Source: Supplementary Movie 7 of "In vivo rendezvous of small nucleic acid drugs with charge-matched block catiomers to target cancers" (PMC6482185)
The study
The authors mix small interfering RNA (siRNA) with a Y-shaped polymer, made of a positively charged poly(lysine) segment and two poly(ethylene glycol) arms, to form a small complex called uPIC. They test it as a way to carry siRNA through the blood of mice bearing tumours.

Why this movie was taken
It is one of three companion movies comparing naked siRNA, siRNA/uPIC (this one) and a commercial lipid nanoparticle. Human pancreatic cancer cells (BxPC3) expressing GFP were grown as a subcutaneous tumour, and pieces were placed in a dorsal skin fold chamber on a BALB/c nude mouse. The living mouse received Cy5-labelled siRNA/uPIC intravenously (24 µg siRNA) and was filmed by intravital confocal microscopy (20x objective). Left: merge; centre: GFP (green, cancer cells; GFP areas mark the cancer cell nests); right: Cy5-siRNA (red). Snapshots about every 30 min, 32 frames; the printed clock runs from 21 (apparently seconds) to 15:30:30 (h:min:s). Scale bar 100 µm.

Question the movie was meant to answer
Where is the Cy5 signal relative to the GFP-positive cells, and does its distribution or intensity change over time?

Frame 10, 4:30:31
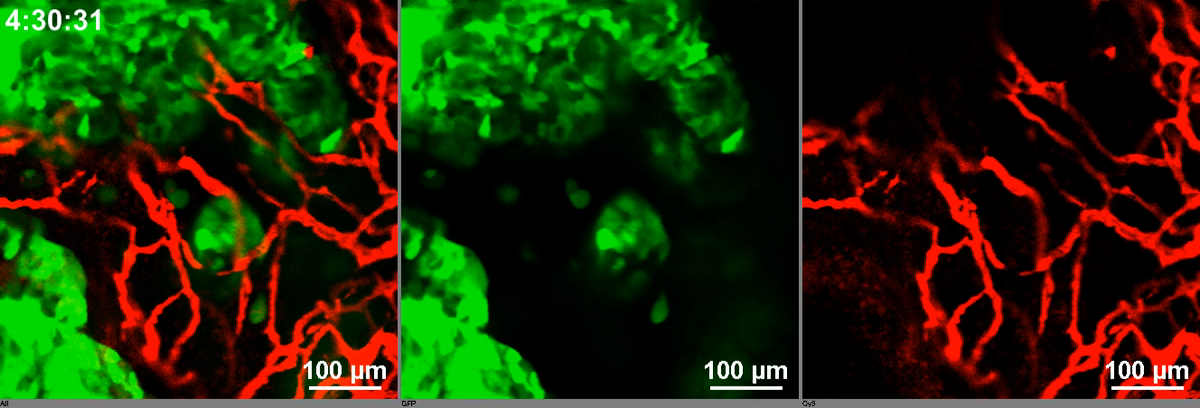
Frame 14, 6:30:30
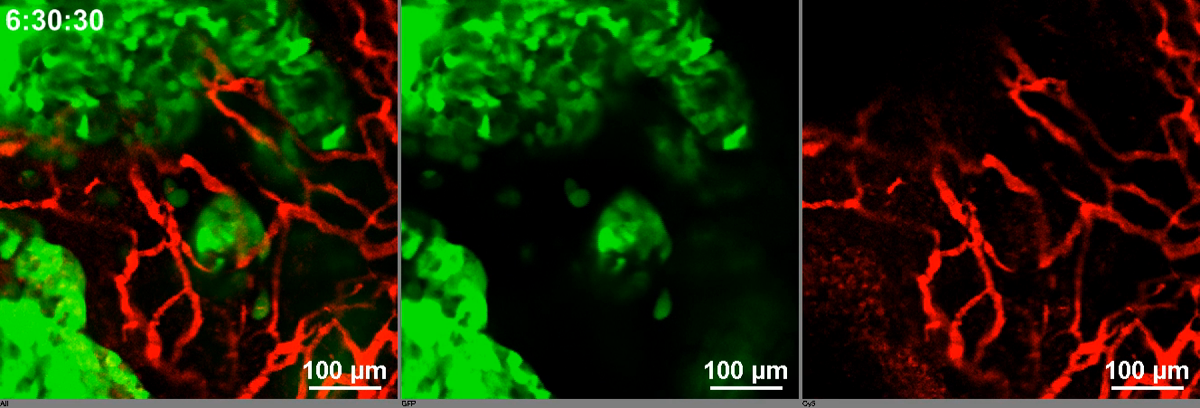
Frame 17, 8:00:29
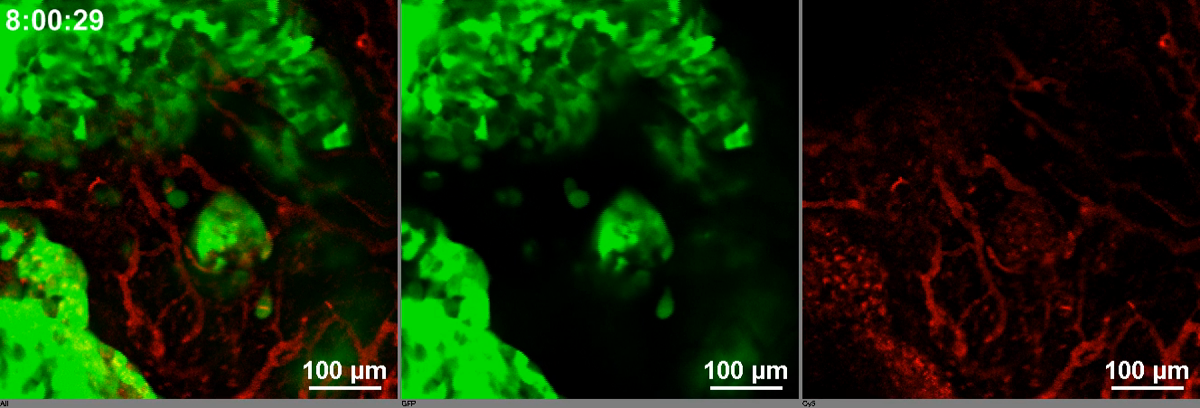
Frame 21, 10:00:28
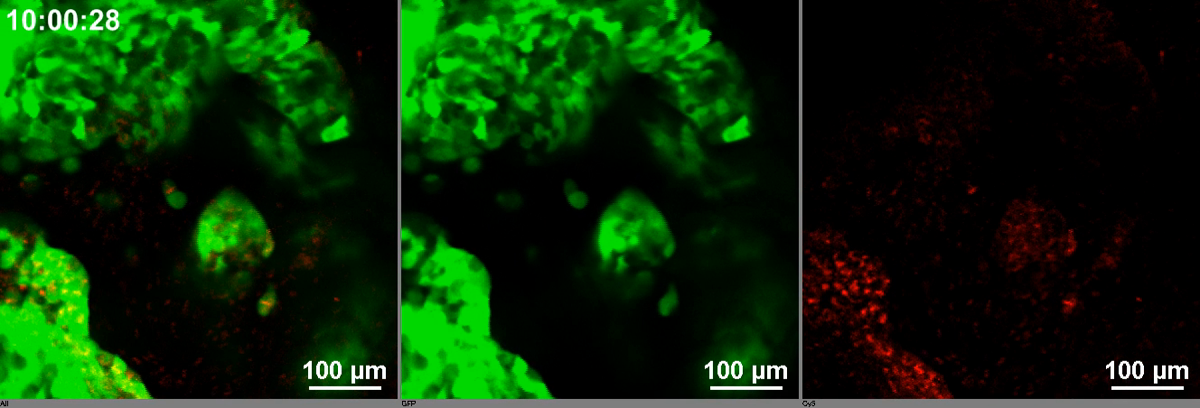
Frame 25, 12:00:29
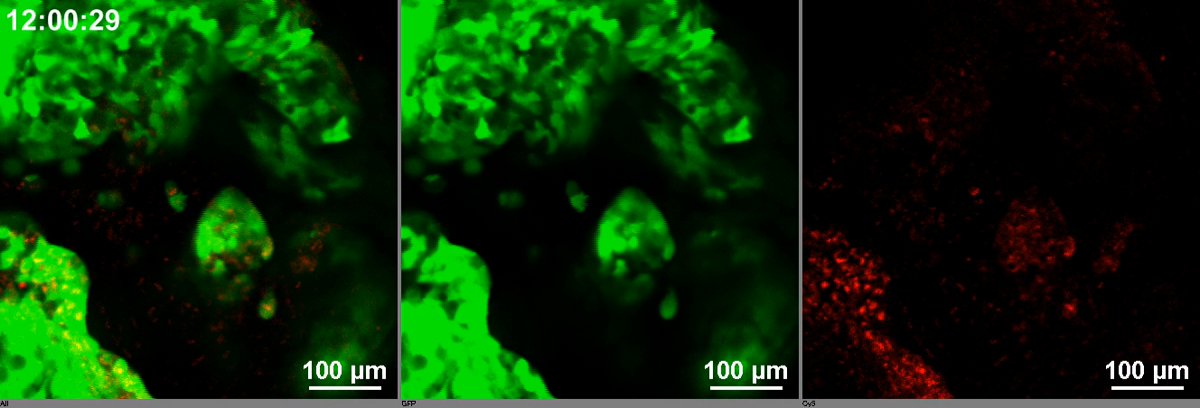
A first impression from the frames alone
Cargo accumulates in the nest with few visible vessels and largely misses the nest crossed by vessels. Vessels cross and skirt the upper nest for hours, yet it gains only sparse grain; the lower nest, with few vessels touching it in plane, becomes the strongest deposit. In-plane vessel proximity therefore does not predict uptake here. Candidate causes are unseen vessels beneath the lower nest, different vessel leakiness, matrix barriers, or cancer cells that differ in endocytosis.

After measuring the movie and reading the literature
Neighbouring tumour nests take up siRNA very unequally
In one imaged plane of one mouse tumour, two of four tumour-cell regions took up much more of an injected RNA drug than the other two, and this was not explained by how close visible vessels were; what lies above and below the plane was not seen.

This is one plane of one tumour, and no z-stack, matrix stain or isolated-cell uptake exists to test the cause. What can be settled is where the cargo went.

The first reader saw it collect in the lower nest, which few visible vessels touch, and largely miss the upper nest, which vessels cross. That contrast is real. Lower-nest Cy5 rises for about 8 h while the vessels dim, then levels off; the upper nest stays at a few units. Late means are 36.7 against 2.9 and 5.3 for the upper nest's left part and right lobe, in the same order in 3 of 3 late windows. The GFP-bright core with almost no Cy5 excludes bleed-through. Drift and clipping make the ratios approximate.

The title overreaches. The island, the nest most wrapped by vessels, labels almost as strongly as the lower nest. So 2 of 4 regions label strongly, one vessel-rich and one vessel-poor. Label falls with vessel distance within 2 of the 4. Proximity matters locally but does not rank the nests.

I then asked whether cargo in the tissue outside explains the ranking. The upper-left and lower nests share a strip of stroma that fills with a transient haze at 1 h and slowly brightens later. Where border exposures overlap, 9 of 10 lower-nest segments exceed all 12 upper-left segments, and all 8 island segments exceed all 18 upper-right ones. But the exposure estimate is soft: the lower/upper ratio ranges from 0.5 to 1.95 with the vessel cut-off, and strict exclusion favours the lower nest. Segments are not independent. Early haze also predicts late label inside each of these two nests, so supply plays some role.

Two causes therefore remain close: a difference in entry, uptake or retention at the nest border (about 40%), and unseen supply above or below (about 35%). A diffuse band inside the lower nest at 30 min keeps the second alive. Weak leak near the upper-right lobe probably contributes.

Movie 6 shows two nests keeping 14.3 and 1.05 units of naked siRNA, but stromal residue at 1 h also differed five-fold, so it is only an analogy. Movie 8 has too little label.

The paper shows both nests in Supplementary Fig. 11b but quantifies only the lower one. Uneven carrier distribution within tumours is known; PMC6929971 is the nearest paper opened. The use of this case is a caution: here, the quantified nest does not represent its neighbour.

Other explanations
1. Hidden supply above/below the lower nest and island (about 35%). FOR: a diffuse band lies inside the lower nest at 30 min, apart from in-plane vessels; label peaks 20-40 um inside the edge; the island's area grows from 1.4k to 4.1k px, as if cut near its cap. AGAINST: the upper-left rim touches hazy stroma and stays weak. Cannot be excluded.
2. Regional vessel leakiness as main cause (about 15%). FOR: perivascular median at frame 10 is 12 (left-mid), 9 (lower-mid), 0 (upper-right gap), 0 (right), fitting the poor upper right lobe. AGAINST: the upper-left border sits in the leaky zone; island and upper-right segments differ at overlapping exposure.
3. Optical artefact: attenuation, focus drift, clipping (about 10%). FOR: drift and clipping are measured. AGAINST: vessels at the upper nest are bright; GFP in its left part is stable (131 to 127 over frames 2-17); the island at matched GFP is labelled.
4. GFP bleed-through: excluded by the almost Cy5-free bright core.

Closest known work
Nearest opened: PMC6929971 (excerpts), 3D microCT of liposomes: uneven distribution within tumours, linked to vessel support and stroma. Same principle; differs in cargo, scale, and no live time course of neighbouring nests. Left as new: only the nest-by-nest time course and border-segment comparison for this one uPIC field.
PMC6482185 (source, opened): same data; quantifies one nest.
PMC6993242 (review, excerpts opened): nanomedicine heterogeneity across scales; vascular bursts challenge uniform EPR (it cites Matsumoto 2016, which I did not open).
PMC6727195 (excerpts opened): BxPC-3 window-chamber tumours have homogeneous vessels and no hypoxic regions; makes unseen vessels plausible; no carrier uptake.
PMC3315578 (excerpts opened): live imaging of heterogeneous tumour vessel leak; no nest comparison.
PMC7616664 (abstract opening only): vessel and macrophage densities predict nanomedicine accumulation.

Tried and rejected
An inverse rule (vessel-crossed nests are spared): rejected by the island. Vessel distance as sole predictor between nests: fails; within regions it holds in 2 of 4. Early haze as sole predictor: matched tiles still differ; but early haze does correlate with late label inside the upper left (rho 0.71) and lower nest (0.56), which favours supply having some role. Bleed-through rejected. My first statement that the two borders had nearly equal exposure (1.25-fold) was narrowed after the sensitivity test (0.5 to 1.95). My use of Movie 6 as an equal-exposure case was narrowed: equal at 30 min (144 vs 132 mean), five-fold different residue at 1 h. First nest mask replaced; a check failed on an argument; whole-frame drift estimates, probably locked by the static overlay, were replaced by patch matching.

